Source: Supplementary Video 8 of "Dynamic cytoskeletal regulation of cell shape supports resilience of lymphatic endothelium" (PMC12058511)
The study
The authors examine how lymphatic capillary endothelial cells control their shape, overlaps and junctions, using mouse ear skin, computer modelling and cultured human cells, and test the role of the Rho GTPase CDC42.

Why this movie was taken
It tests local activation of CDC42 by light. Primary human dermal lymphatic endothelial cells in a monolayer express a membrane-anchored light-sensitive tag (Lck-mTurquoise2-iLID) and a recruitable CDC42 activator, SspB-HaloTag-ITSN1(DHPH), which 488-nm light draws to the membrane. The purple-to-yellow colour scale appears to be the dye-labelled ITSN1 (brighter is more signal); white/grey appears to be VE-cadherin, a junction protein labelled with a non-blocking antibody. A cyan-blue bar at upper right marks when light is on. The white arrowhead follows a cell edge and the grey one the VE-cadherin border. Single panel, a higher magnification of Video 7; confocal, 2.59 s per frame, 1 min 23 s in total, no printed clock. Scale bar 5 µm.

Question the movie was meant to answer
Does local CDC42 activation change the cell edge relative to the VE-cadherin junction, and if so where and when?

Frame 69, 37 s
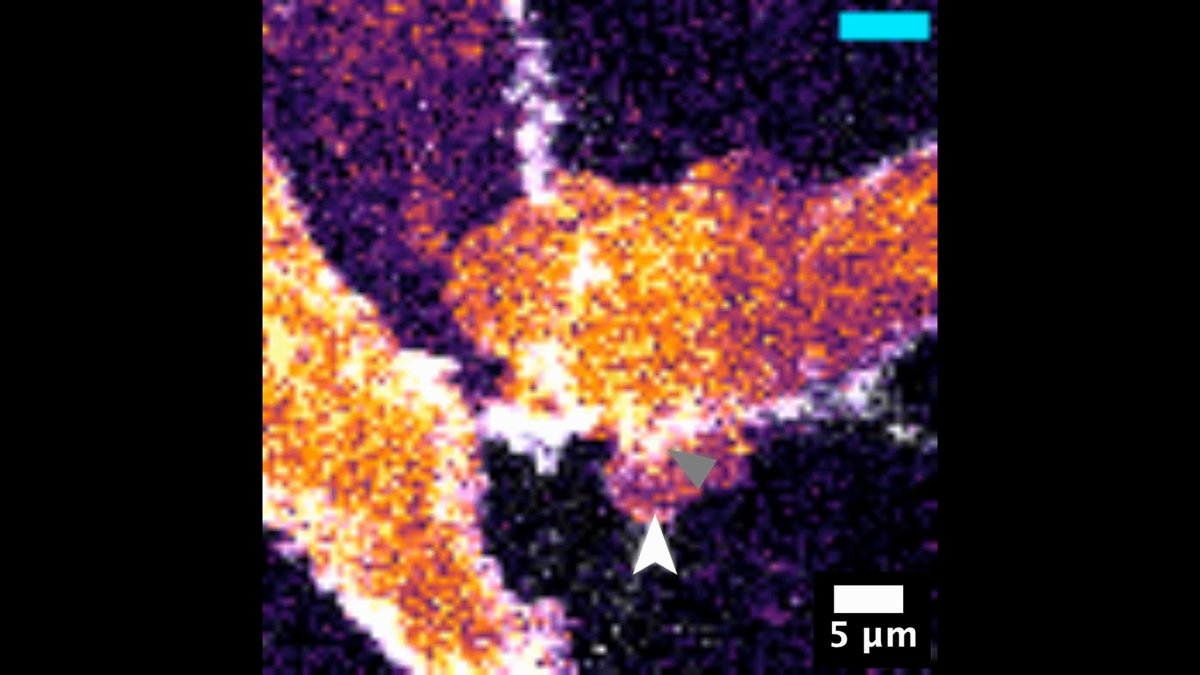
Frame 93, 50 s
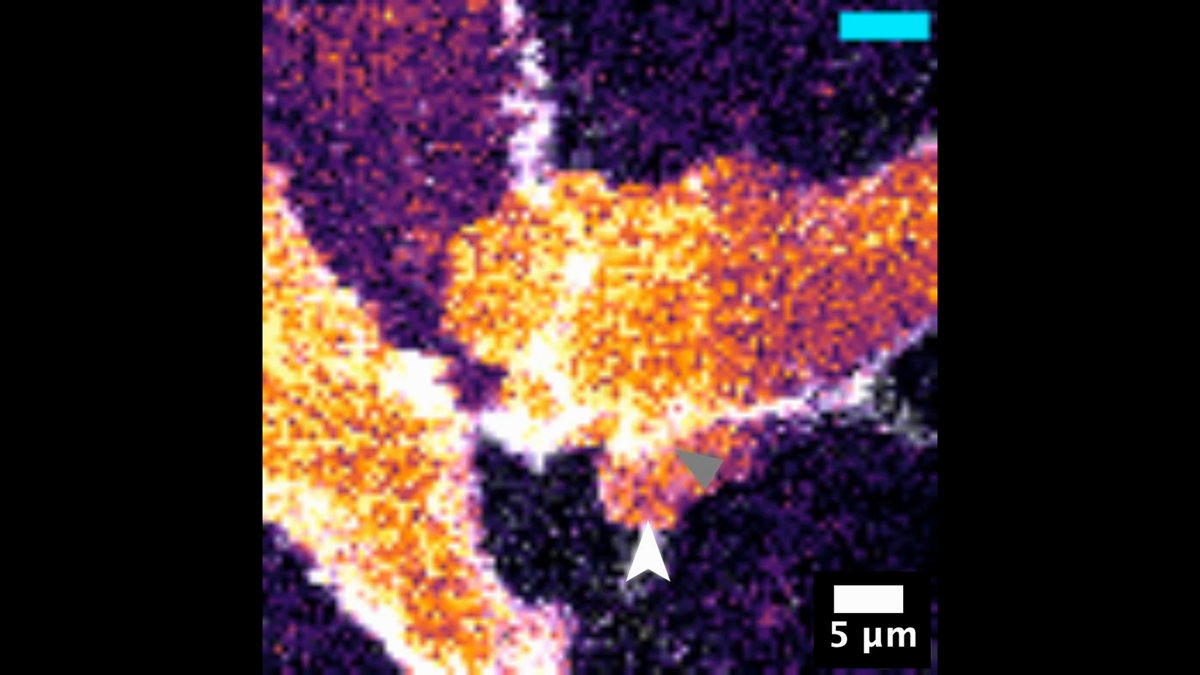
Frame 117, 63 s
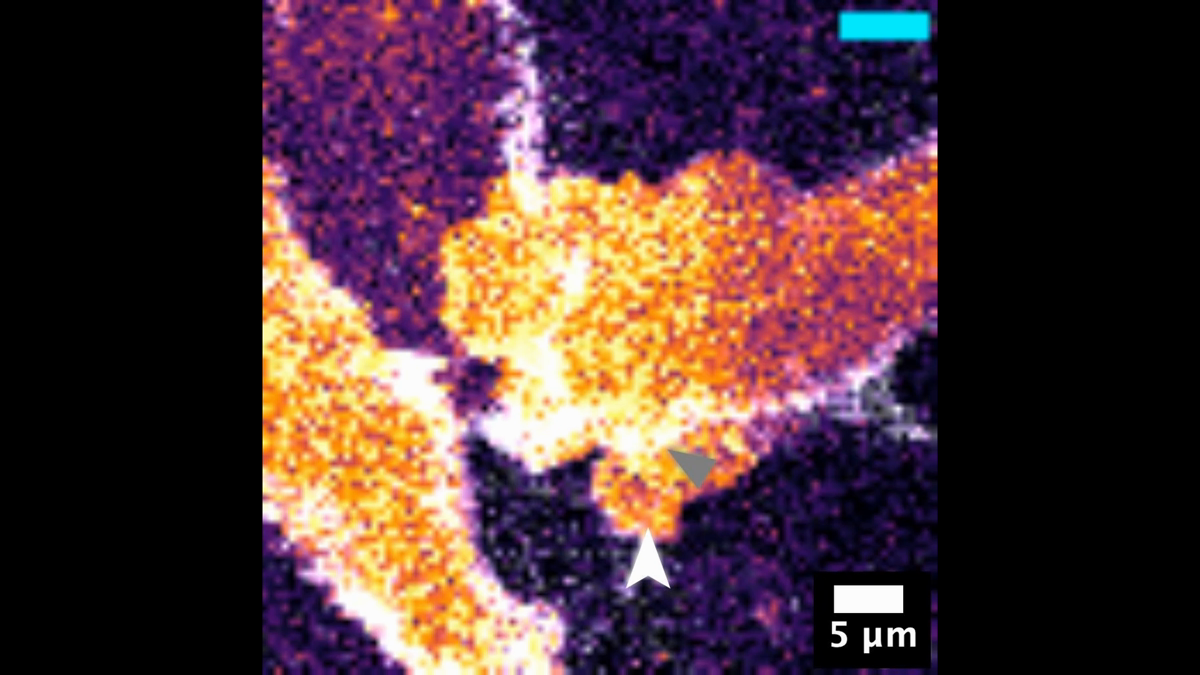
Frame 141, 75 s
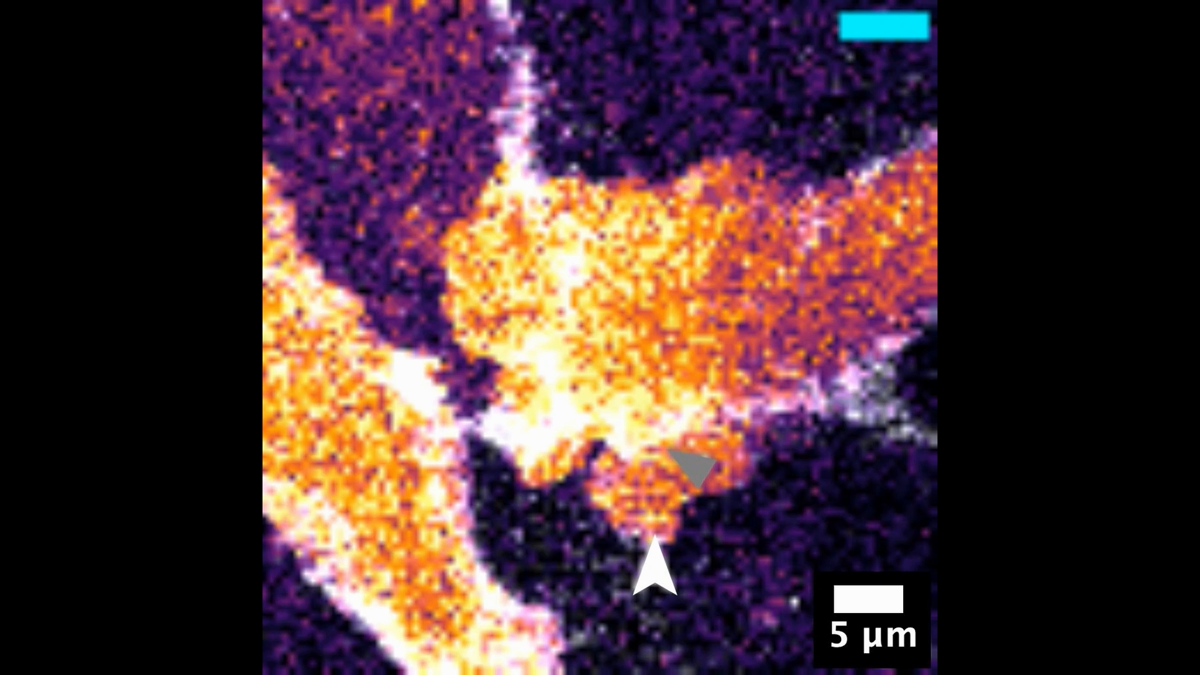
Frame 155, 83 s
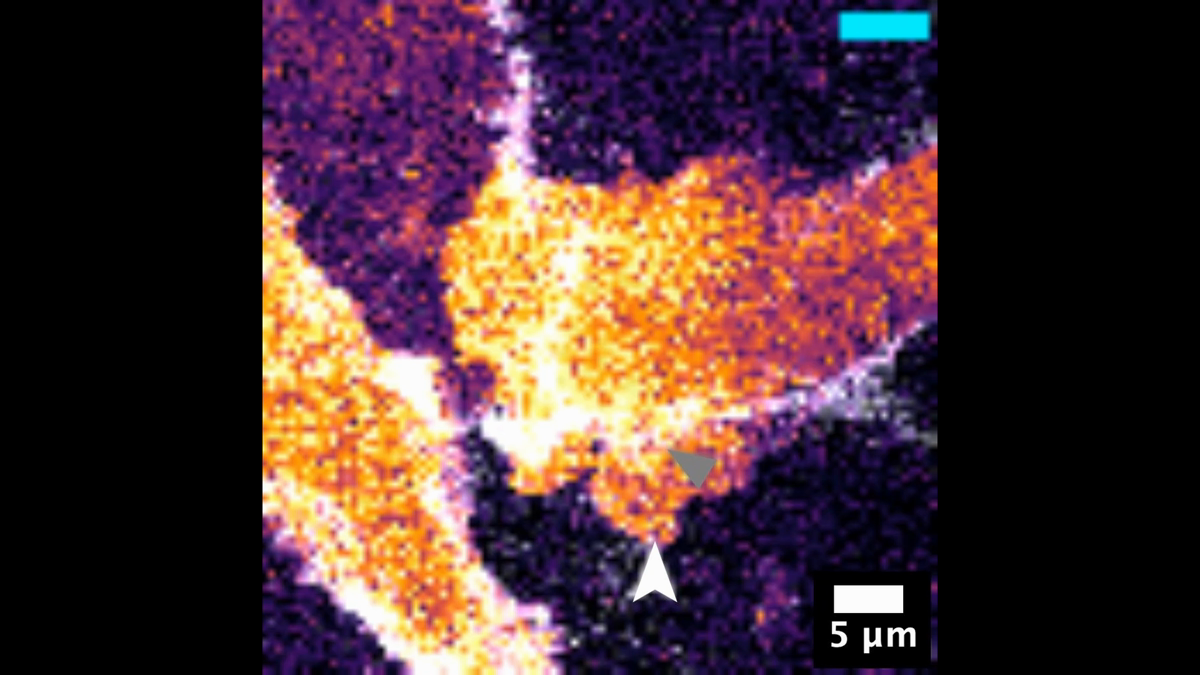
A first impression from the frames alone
The spreading edge is scalloped, with persistent notches that look like pinning points. Seen: the lit margin advances as rounded lobes separated by notches. The sheet bows around a small ITSN1-poor pocket near the multicellular corner from about 31 s to the end, although the sheet on both sides is bright. A narrow cleft also persists between the first flap and the newer lobe from about 66 to 78 s while both sides grow. Both notches lie beside dense VE-cadherin. Inference: dense or multicellular adhesions may locally hold the membrane or block its path, so that uniform activation gives lobes. This could be relevant to how lobed lymphatic endothelial borders form, but the movie lasts only 83 s. An independent instability of actin-driven edges could also make scallops.

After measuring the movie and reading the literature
Lit cell edge spreads in lobes with fixed notches
In one lymphatic endothelial cell, switching on CDC42 with light makes the edge spread in lobes with three notches that hold their place for nearly a minute, but the notches do not follow VE-cadherin density and seem to lie where the edge went little beyond a thin rim already present, so the movie does not show that junctions pin it.

What cannot be tested comes first: no membrane, actin or adhesion marker is shown and no notch was cut, so the cause of the notches is open. What is seen is one cell in one recording.

Blue light recruits the CDC42 activator and the cell edge spreads in rounded lobes. I traced it in Video 7, where the same field has separate colour panels. Three notches keep their angle: the lower cleft and the upper notch in 22 of 22 images from 26 to 80 s, the corner notch in 15 of 22. Depth reaches 2-3 um. The outermost scallops lie at the edge of the light box, which cuts this cell, so activation was not uniform.

Pinning by dense VE-cadherin is not supported. Only 1 of 3 notches has a dense plaque on its path; the upper one has none (0.02), while the second lobe crosses the densest plaque sampled (0.73). VE-cadherin did not predict poor advance (p 0.33 and 0.72). The same test detects planted slowing of 4 um in 88% of trials but of 1 um in only 27%, so weak slowing remains possible. The lower cleft, over the plaque, did advance late and is filling by the last image, and the corner edge stalls where cells meet; these are single examples that fit delay or obstruction.

My first alternative, lobes started at separate times, also failed: almost the whole lit margin moves at 10-16 s. Comparison with the dim rim before light is more useful. At all 3 notches the edge at 73 s is only 0.3-1.8 um beyond that rim, against 4.2-6.3 um at 3 of 4 lobes. So part of the early movement is probably ITSN1 filling thin membrane already there, with true extension in some stretches only (about 55%, inferred). The fourth lobe does not fit, though its neighbour's brightness spoils the measure, and at a higher rim threshold the notches gain 2.3-2.8 um.

In the same recording 2 of 3 bright lit cells extended clearly, and unlit margins moved 0.65 um or less in median. Notches were not counted in other cells.

The paper plots lobed extensions in Fig. 5k without discussing notches, and shows stable concave regions over weeks in Fig. 2k. The nearest opened work uses the same tool and finds overlap independent of VE-cadherin; junctional lamellipodia limited by VE-cadherin are described too. The lobes are thus a new case of a known kind. Next: pulse the light repeatedly on one cell with membrane, adhesion and microtubule markers, and ask whether notches return to the same places.

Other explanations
1) VE-cadherin plaques pin every notch: about 5%. For: 1 of 3 notches (110 deg) has dense VE-cadherin on its path (0.57). Against: the upper notch has none (0.02); at the final edges VE-cadherin is 0.12, 0.02, 0.01; the second lobe crosses the densest sampled (0.73). No correlation: rho -0.19 at 31 s, +0.26 at 73 s, circular-shift p 0.33, 0.72. Calibrated on planted slowing, this test finds a 4-um effect in 88%, 2-um in 60%, 1-um in 27% of trials, so a weak effect is not excluded.
2) Mixed: neighbours obstruct the corner notch and the plaque delays the lower cleft: about 22%. For: the corner edge stalls at about 11 um; the plaque region emerges late (110 deg reaches +3 um at 47 s, against 18-23 s elsewhere). Against: one example of each; corner notch missed in 7 of 22 images.
3) Separate lamellipodia starting at different sites and times, or an intrinsic edge instability: about 13%. Against the first: nearly simultaneous onset (10-16 s). It was my first choice and that test went against it.
4) Display, drift, compression or arrowhead artefact: about 5%; Video 7's ITSN1 panel lacks arrowheads and gives the same shape.

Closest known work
Nearest: PMC10393062 (opened, passages): the same OptoITSN tool in blood outgrowth endothelial cells; cells extend in the lit region, overlap without clear VE-cadherin change, barrier gain independent of VE-cadherin; no notch analysis in the passages read. PMC12058511 (source, opened): lobed extension in Fig. 5k. PMC7815704 (opened, passages): junction-associated lamellipodia of 1-5 um, blocked by high local VE-cadherin; same scale and in general form the reader's hypothesis, but spontaneous and slower. PMC5738342 (opened, passages): VE-cadherin overexpression blocks such lamellipodia. PMC4320108 (opened, passages): local lamellipodia extend beyond the VE-cadherin band. PMC6119192, PMC7140849, PMC6428246 (abstracts only): leads. Left as new: fixed notch positions in one lymphatic cell, near its pre-light rim, without a VE-cadherin correlate.

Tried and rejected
My first explanation, staggered initiation sites, was rejected because onset was nearly simultaneous. Unmixing Video 8 failed at white pixels and arrowheads. Contour controls in a check (mask leakage, areas of 4545 um2) and the upper unlit margin and large-cell mask in a check were spoiled; replaced by ray controls in a check. In a check even a still unlit margin had advance-profile r=0.83, so profile correlation is not diagnostic. Low thresholds fail at 162 deg (0.10: none found) and on the left side. Cannot be run here: membrane marker, actin, adhesion markers, laser cut of a notch, repeat illumination. First script failed on an import.

